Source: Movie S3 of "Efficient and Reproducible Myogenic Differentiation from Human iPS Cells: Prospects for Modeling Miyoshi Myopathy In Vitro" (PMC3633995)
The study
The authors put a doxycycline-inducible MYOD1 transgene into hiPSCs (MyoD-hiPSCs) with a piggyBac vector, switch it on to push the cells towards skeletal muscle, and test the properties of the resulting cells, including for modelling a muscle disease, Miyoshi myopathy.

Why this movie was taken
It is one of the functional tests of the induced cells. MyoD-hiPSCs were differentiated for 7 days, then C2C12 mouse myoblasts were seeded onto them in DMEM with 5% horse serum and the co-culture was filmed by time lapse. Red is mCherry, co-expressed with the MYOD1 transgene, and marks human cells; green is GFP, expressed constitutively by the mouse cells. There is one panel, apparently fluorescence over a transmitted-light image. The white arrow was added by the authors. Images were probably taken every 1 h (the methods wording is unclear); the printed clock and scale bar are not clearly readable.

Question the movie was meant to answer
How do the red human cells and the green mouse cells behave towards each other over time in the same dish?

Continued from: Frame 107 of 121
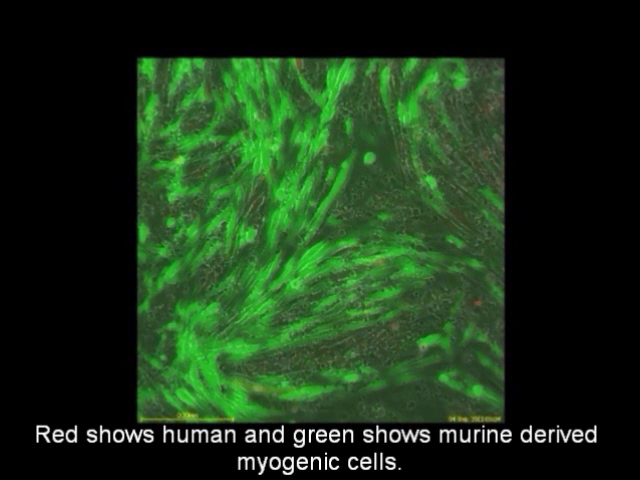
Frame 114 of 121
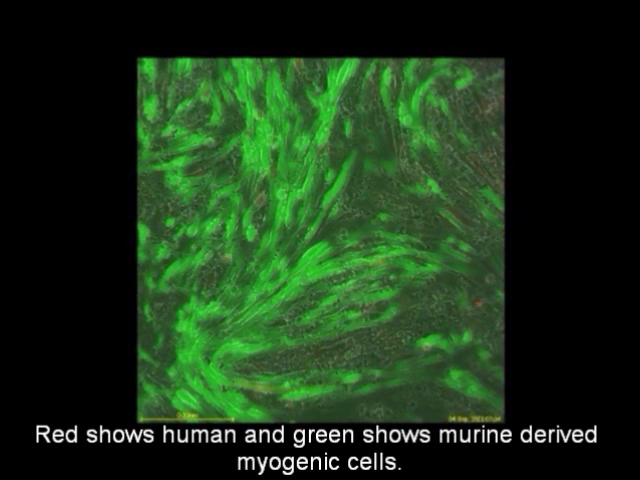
The human–mouse hybrid keeps mCherry and GFP together into a fifth time point, as expected of two cells sharing one cytoplasm. The culture changes in a single step and is then held; the stamp is consistent with an advance of one hour. Mouse cells now curve more smoothly around the end of the gap beside the hybrid, yet its faint, slender dual-signal body stays at the edge of the lower stream and no mCherry-only cell separates. Since the mixing step, the body has crept a few micrometres or more away from where the human cell lay, by roughly half its own width, and both reporters have gone with it. That is what a single cell should do, though the shift is small.

The second candidate at the upper left has lost its dual-signal spot, so brief overlap or a fragment now explains it better than fusion. Elsewhere in the upper sheet, mCherry forms a compact patch between GFP strands, so not all human cells have mixed with mouse neighbours. The mCherry streak on the arching stream gains more GFP while keeping its mCherry. A rise spread over successive hours is slower than cytoplasmic mixing after fusion should be, so a mouse cell gradually covering it is more likely.

The arching stream's mouse cells draw into smoother bands. The rounded GFP cell in the gap disappears, probably by detaching, while two at the lower right give way to an elongated body, probably by respreading.

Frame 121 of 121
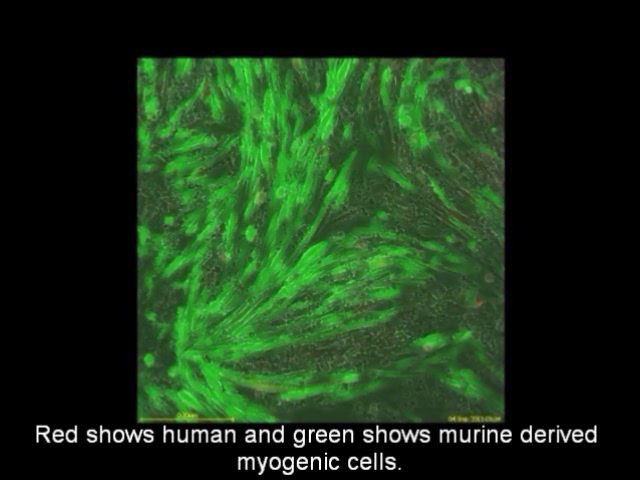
The human–mouse hybrid still carries mCherry and GFP along one slender body at a sixth time point, about five hours after mixing, so fusion remains the best explanation for the originally arrowed human cell. The surrounding mouse cells reorganise in a single step, after which the image is held. Their rounded bend around the gap tightens into a sharp junction from which straight strands fan out, probably because the aligned cells are pulling on one another and on a firm attachment. The hybrid stays at the edge of the lower strand and creeps slightly further from its original site with both reporters together, making chance overlap less likely, though nuclei and membranes are unresolved.

Two other human sites now give both signals. On the arching stream, the mCherry streak lies within a bright GFP body after its GFP has risen step by step. In the upper sheet, the compact patch that was mainly mCherry now also gives GFP signal. Either could be a second fusion, but the gradual rise in one and the compact shape and single time point of the other leave overlap open. Several rounded GFP cells remain outside the strands.

Overall, the movie supports at least one human–mouse fusion, while most mouse cells show no visible mCherry and some mCherry patches remain separate.

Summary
Human MyoD-hiPSC-derived cells, marked by mCherry, share the dish with GFP-expressing C2C12 mouse myoblasts. From other work, human and C2C12 myoblasts can fuse into hybrid myotubes (PMC6695424), so a hybrid should carry both reporters in one cytoplasm. The movie holds each image for several frames: its 121 frames contain 17 distinct time points. The poorly legible stamp suggests hourly images over about 17 hours, with one probable missing hour near frame 40.

Mouse myoblasts crawl, round up, respread and gather into tighter streams throughout. Areas without GFP are mostly not bare; their texture and trace of mCherry suggest human cells with weak reporter. The arrowed human cell stays compact, with a mouse spindle toward each end and no evident GFP, through frame 77. At frame 78 it and the mouse spindle beneath the arrow exchange signals: the mouse cell loses its bright outline and gains mCherry, while the human cell's site gains GFP and loses almost half its mCherry peak. The longer dual-signal body persists to frame 121, about five hours, while nearby mouse strands tighten into a fan-like junction. Nuclei and membranes are never resolved.

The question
Human and mouse cells lie in contact among aligned streams, and at least one human cell very probably fuses with an identifiable mouse neighbour. Frames 1, 33 and 77 show the pair side by side with separate reporters; frame 84 shows the two-way exchange; frames 85–121 show both reporters persisting together at five further time points and creeping as one body. A sliding mouse cell would not carry mCherry the other way, so overlap is a poorer explanation, though without nuclei or membranes it is not fully excluded. Fusion frequency cannot be judged. Most mouse cells show no mCherry, the dual-signal spots at frames 33 and 100 did not last, and two late candidates (an arching-stream streak whose GFP rises from frame 100 and an upper-sheet patch at frame 121) remain open.

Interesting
1. The human cell lies beside mouse spindles at both ends for about 11 hours, then mixes with only one. Contact alone may be insufficient, with fusion competence as the slow step. From other work, fusion needs myomaker on both cells but myomerger on only one (PMC5461499), so the two neighbours could have differed in myomaker. Confidence is moderate, from one event. Imaging every few minutes with a myogenin reporter, and with myomaker knocked out in either partner, would test this.

2. At the mixing step, mCherry peak signal falls by almost half while the total in the body falls by only about a tenth and the body lengthens. Dilution into a shared cytoplasm is therefore likelier than bleaching or loss; a separate mCherry patch near the right edge keeps its brightness. The further decline over later hours could be focus, thinning or lower transgene expression. Confidence is moderate to high for the step. Confocal volumes and species-specific nuclear labels would confirm it.

3. Mouse strands converge on a sharp junction beside the hybrid by frame 121. This could be an adhesion point under tension that organises alignment, or simply crowding. Confidence is low to moderate. Traction-force imaging, laser cutting of strands or blebbistatin would test for tension.

